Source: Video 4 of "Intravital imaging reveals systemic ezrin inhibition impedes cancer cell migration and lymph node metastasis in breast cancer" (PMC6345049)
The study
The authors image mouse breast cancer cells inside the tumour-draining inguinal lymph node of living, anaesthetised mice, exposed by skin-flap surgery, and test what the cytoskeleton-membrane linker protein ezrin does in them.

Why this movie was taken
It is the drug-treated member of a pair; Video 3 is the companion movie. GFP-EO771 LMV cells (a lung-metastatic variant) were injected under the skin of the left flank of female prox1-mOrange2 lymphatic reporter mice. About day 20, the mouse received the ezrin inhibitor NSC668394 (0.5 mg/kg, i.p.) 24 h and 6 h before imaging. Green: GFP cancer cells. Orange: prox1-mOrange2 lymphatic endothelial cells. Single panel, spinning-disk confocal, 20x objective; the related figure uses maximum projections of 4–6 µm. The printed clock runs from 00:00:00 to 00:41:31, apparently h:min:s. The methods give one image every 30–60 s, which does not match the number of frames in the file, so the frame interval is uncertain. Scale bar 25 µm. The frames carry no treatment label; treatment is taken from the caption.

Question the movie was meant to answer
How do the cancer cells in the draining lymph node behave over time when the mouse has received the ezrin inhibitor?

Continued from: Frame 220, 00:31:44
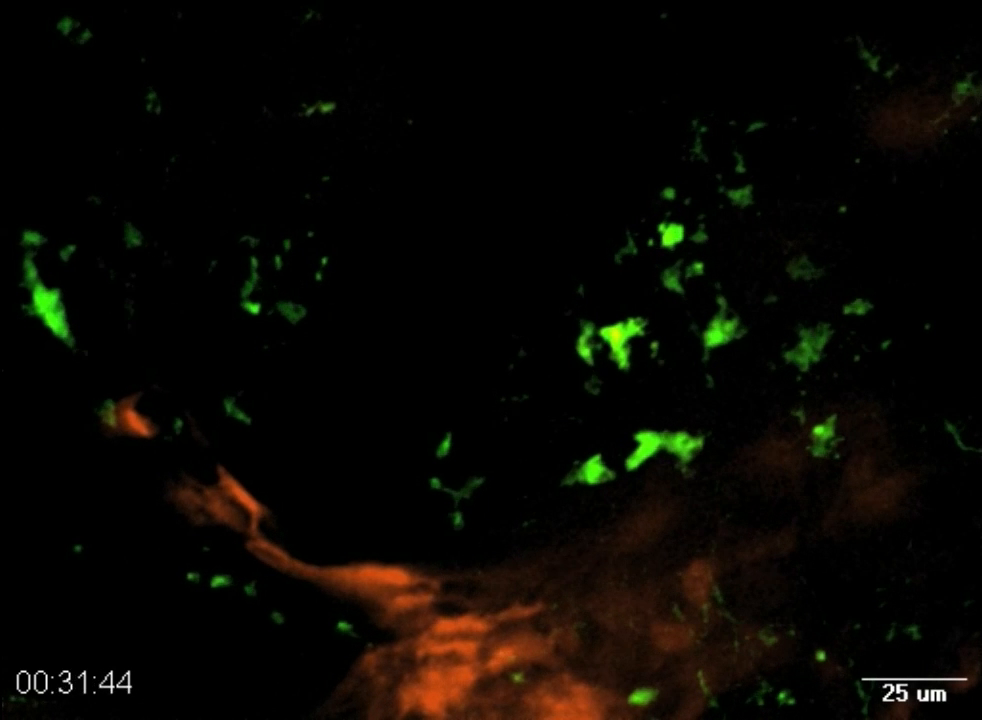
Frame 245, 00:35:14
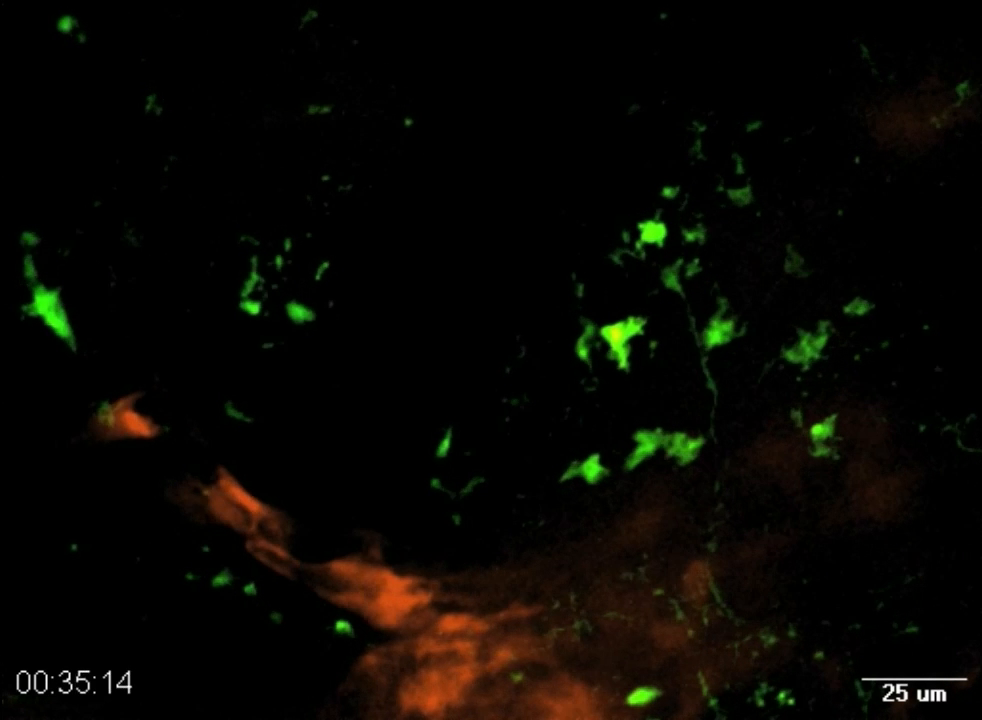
One tumour cell is now clearly displacing its whole body while its neighbours stay anchored. The compact upper-cluster cell rounds up, then shifts 4–5 µm toward fine GFP-positive processes on its far side, mostly after 00:32:44 and near 1.5 µm/min. It continues the direction it has crept in since about 00:24:30, now faster. Steady movement past stationary neighbours argues against focal drift or tissue motion. Contractility may be pulling the body toward those processes, though they could belong to another cell. With its directed path, it is better evidence than the small hollow cell that some GFP-positive cells can still move after NSC668394.

In the beaded group, the separated body also moves about 2 µm farther from its stationary partner and brightens, near 0.5 µm/min.

The long thread brightens on the same path over the last minute or so and can now be traced into the sinus region, strengthening the case for a pre-existing fibre or process. As it sharpens, the branched cell's necks vanish with their tips in place, again fitting a focal step. The sinus strand thins more gradually, probably also through drift rather than endothelial separation. The compact cell near the sinus still gains no reach.

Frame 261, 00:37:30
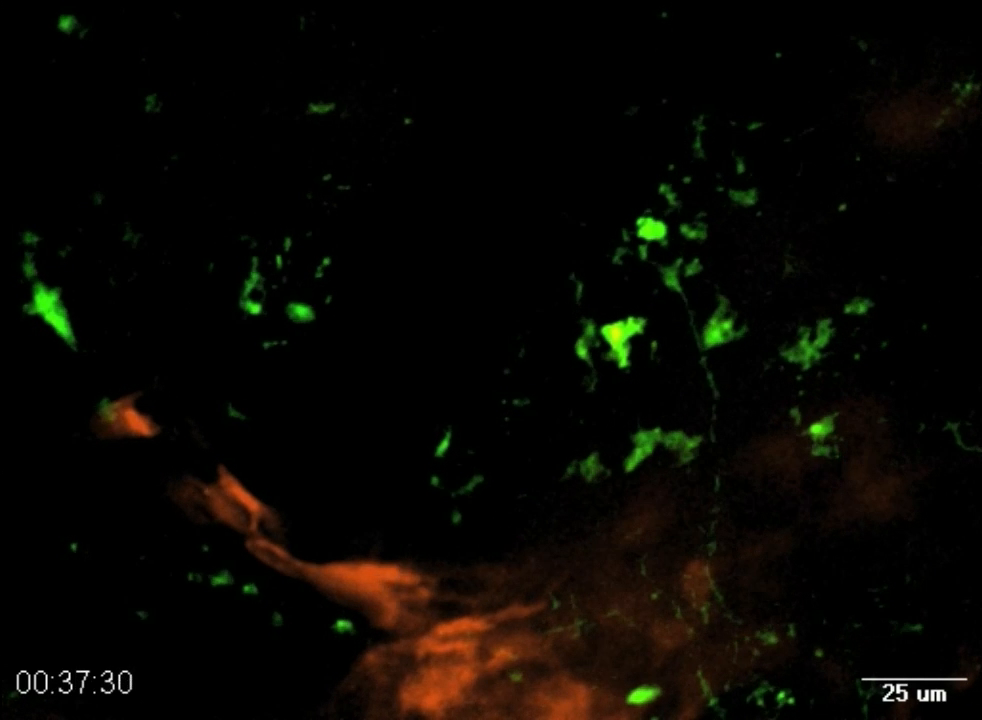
The tumour cell that had been displacing its body has paused. The compact upper-cluster cell moves no more than about 1 µm in 2 min 16 s, so its travel is stop-and-go, and the last burst has not continued. Its neighbours also keep their places.

The compact cell near the sinus progressively dims, and its process becomes hard to trace. Its body does not travel sideways, so it is probably leaving the optical slab, by drift or by moving in depth. Retraction is possible, but GFP loss or death cannot be inferred.

The endothelial lining briefly encloses a dark, cell-sized gap that shifts along the strand, opens at its far edge and is gone by 00:37:30. An unlabelled immune cell could be pressing past the endothelium, but refocusing through a perforated, sloping sinus wall is at least as likely.

The branched cell's necks return, then fade again by 00:37:30, when the long thread is clear. This alternation suggests that the two lie at different depths.

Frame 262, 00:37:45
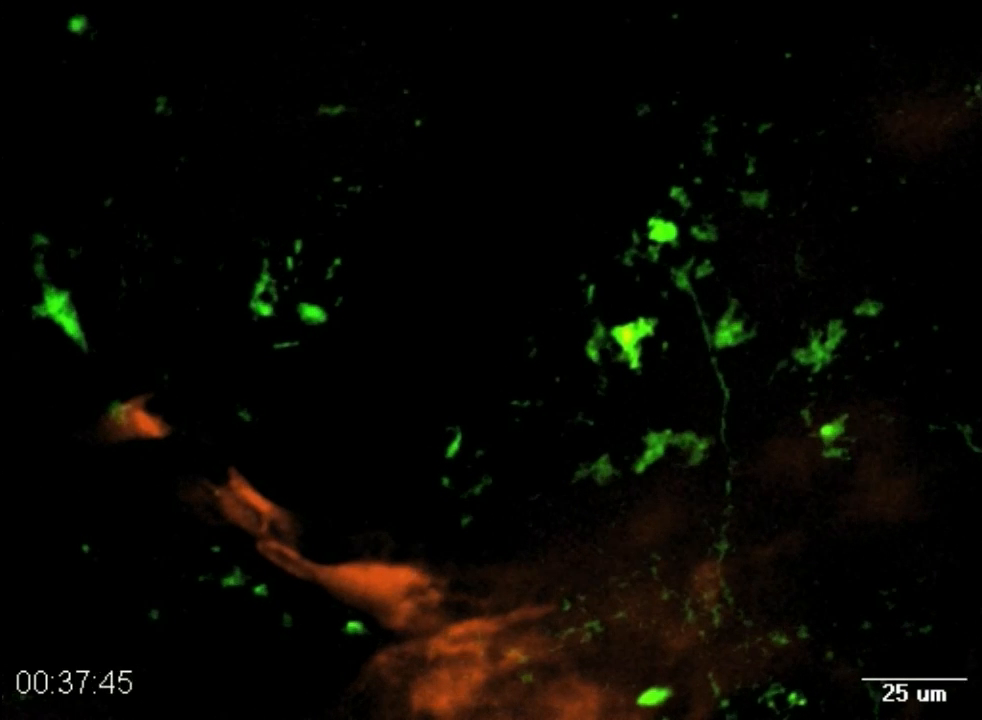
The whole node has been carried sideways, while the tumour cells within it have not migrated. In 15 s the GFP-positive cells, the sinus endothelium and the long thread all move about 2.5 µm in the same direction. Cells crawling independently would not take the lymphatic lining with them, so this is tissue motion, perhaps from breathing or settling of the exposed node. Taken alone, one cell's step would read as about 10 µm/min, so migration here has to be judged against neighbours.

By that standard the compact upper-cluster cell is still paused. Its earlier burst still stands as real displacement, because its neighbours stayed put then.

The thread travels with the tissue, so it is embedded there rather than drifting freely. Its upper stretch is now more continuous and runs into a small tapered GFP-positive body, as it already appeared to at 00:37:30. It may be that cell's long process, though a fibre passing beneath would look similar.

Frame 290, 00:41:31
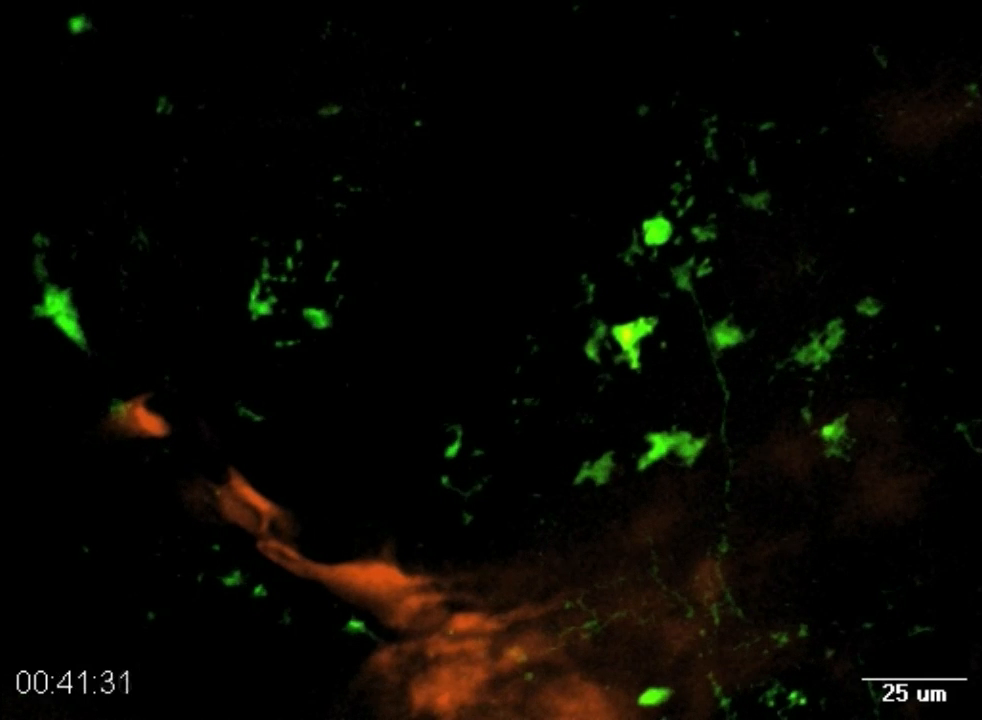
The tumour cells end the movie mostly reshaping in place, while two GFP-positive bodies continue to creep. Over 3 min 46 s, a finger-edged cell beside the long thread loses its upper projections and gathers into a compact body, mostly by 00:39:31. Its neighbours hold position, so this is probably cortical contraction, though the projections may have left the slab. The compact upper-cluster cell becomes rounder and, after a further pause, moves about 1.5 µm the same way as before, bringing its net displacement since 00:24:27 to about 11 µm, near 0.6 µm/min on average. In the beaded group, the separated body moves another micrometre from its stationary partner, about 8 µm since it first stood apart. Such slow, stop-and-go travel would suit mesenchymal crawling or a cell being squeezed through crowded tissue.

The compact cell near the sinus brightens again in place, confirming that its dimming was not loss or death. The V-shaped cell also looks fuller, consistent with focal drift. The node's sideways step does not reverse, which favours settling over breathing.

From about 00:39, part of the branched cell's thin neck is visible together with the thread, so the two do not strictly alternate in depth.

Treated cells thus remodel, and a few travel slowly, with little net travel in the rest; this movie alone leaves ezrin's role in that open.

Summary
Lymph draining the flank tumour delivers cancer cells to this node, where sinuses lined by prox1-mOrange2 endothelium filter it. GFP-positive cells already lie beyond and among this endothelium at 00:00:00. Over 41 min most cells that can be followed reshape without travelling. A small hollow GFP body moves about 6 µm by 00:04:39, turns back nearly to its start by 00:08:09, then fades; a profile returns in the same pocket at 00:24:27, so it probably wandered there without leaving. Thin processes, on the branched cell and the compact cell beside the V-shaped cell, sharpen and fade with their tips fixed, so outgrowth is not shown. Two bodies do travel. The bright upper-cluster cell goes about 11 µm in one direction between 00:24:27 and 00:41:31, including 4–5 µm between 00:31:44 and 00:35:14. A body in the beaded group beyond the isolated endothelial cells moves about 8 µm from its stationary partner after about 00:21. Cortical contraction and local actin assembly probably drive these changes.

The optical section also drifts: the perforated endothelial meshwork of 00:00:00 gives way to a continuous sinus strand by 00:24:27. The early chain loses its links by 00:05:24 while its end bodies stay. The sideways step at 00:37:45 is tissue motion.

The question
This movie answers the question partly. After NSC668394, GFP-positive cells mostly remain in place while remodelling, and a few move slowly, at averages near 0.4–0.6 µm/min with bursts near 1.5. The frames at 00:10:25, 00:24:27 and 00:41:31 show persistent positions once the tissue step is subtracted; 00:24:27, 00:35:14 and 00:41:31 show the displacement. Treated cells are therefore neither uniformly rounded nor completely immobile.

The movie cannot show that ezrin inhibition caused the limited travel. It has no untreated comparison, no readout of phospho-ezrin and only a thin optical slab, so movement in depth is missed. In the companion movie many bodies also hold their places, but it is another field sampled every 2 min, so rates cannot be compared fairly. Other work reports that NSC668394 reduces cancer-cell migration and lymph node metastasis [PMC10010290].

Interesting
1. A GFP-positive thread, traceable for roughly 85 µm late in the movie, runs from a small upper-cluster body into the sinus region, where finer threads branch. A second, about 30 µm long, is visible at the far side of the sinus around 00:05–00:10. They could be long cell processes, or reticular fibres whose conduits carry small lymph-borne proteins. I am confident the long one is a persistent structure, but unsure it belongs to that cell. Z-stacks, a membrane label, collagen imaging and a tumour-free control node would test this.

2. The branched cell keeps three thin arms with swollen tips, and several other GFP bodies are only 5–10 µm across. Some may be fragments, or host cells holding tumour GFP: in a melanoma model, sinus macrophages captured tumour-derived fluorescent particles, and dendrite-shaped deposits on follicular dendritic cells changed shape without moving [PMC4358226]. Immobility of such bodies would say nothing about ezrin. My confidence is low, because a thin slab shrinks profiles. Nuclear-tagged cancer cells with CD11c, CD169 and CD35 staining would separate these.

3. The V-shaped cell stays joined to its neighbour throughout. This probably reflects adhesion or shared cytoplasm; I am moderately confident of lasting contact. Cadherin staining and photobleaching one partner to look for GFP exchange would distinguish them.

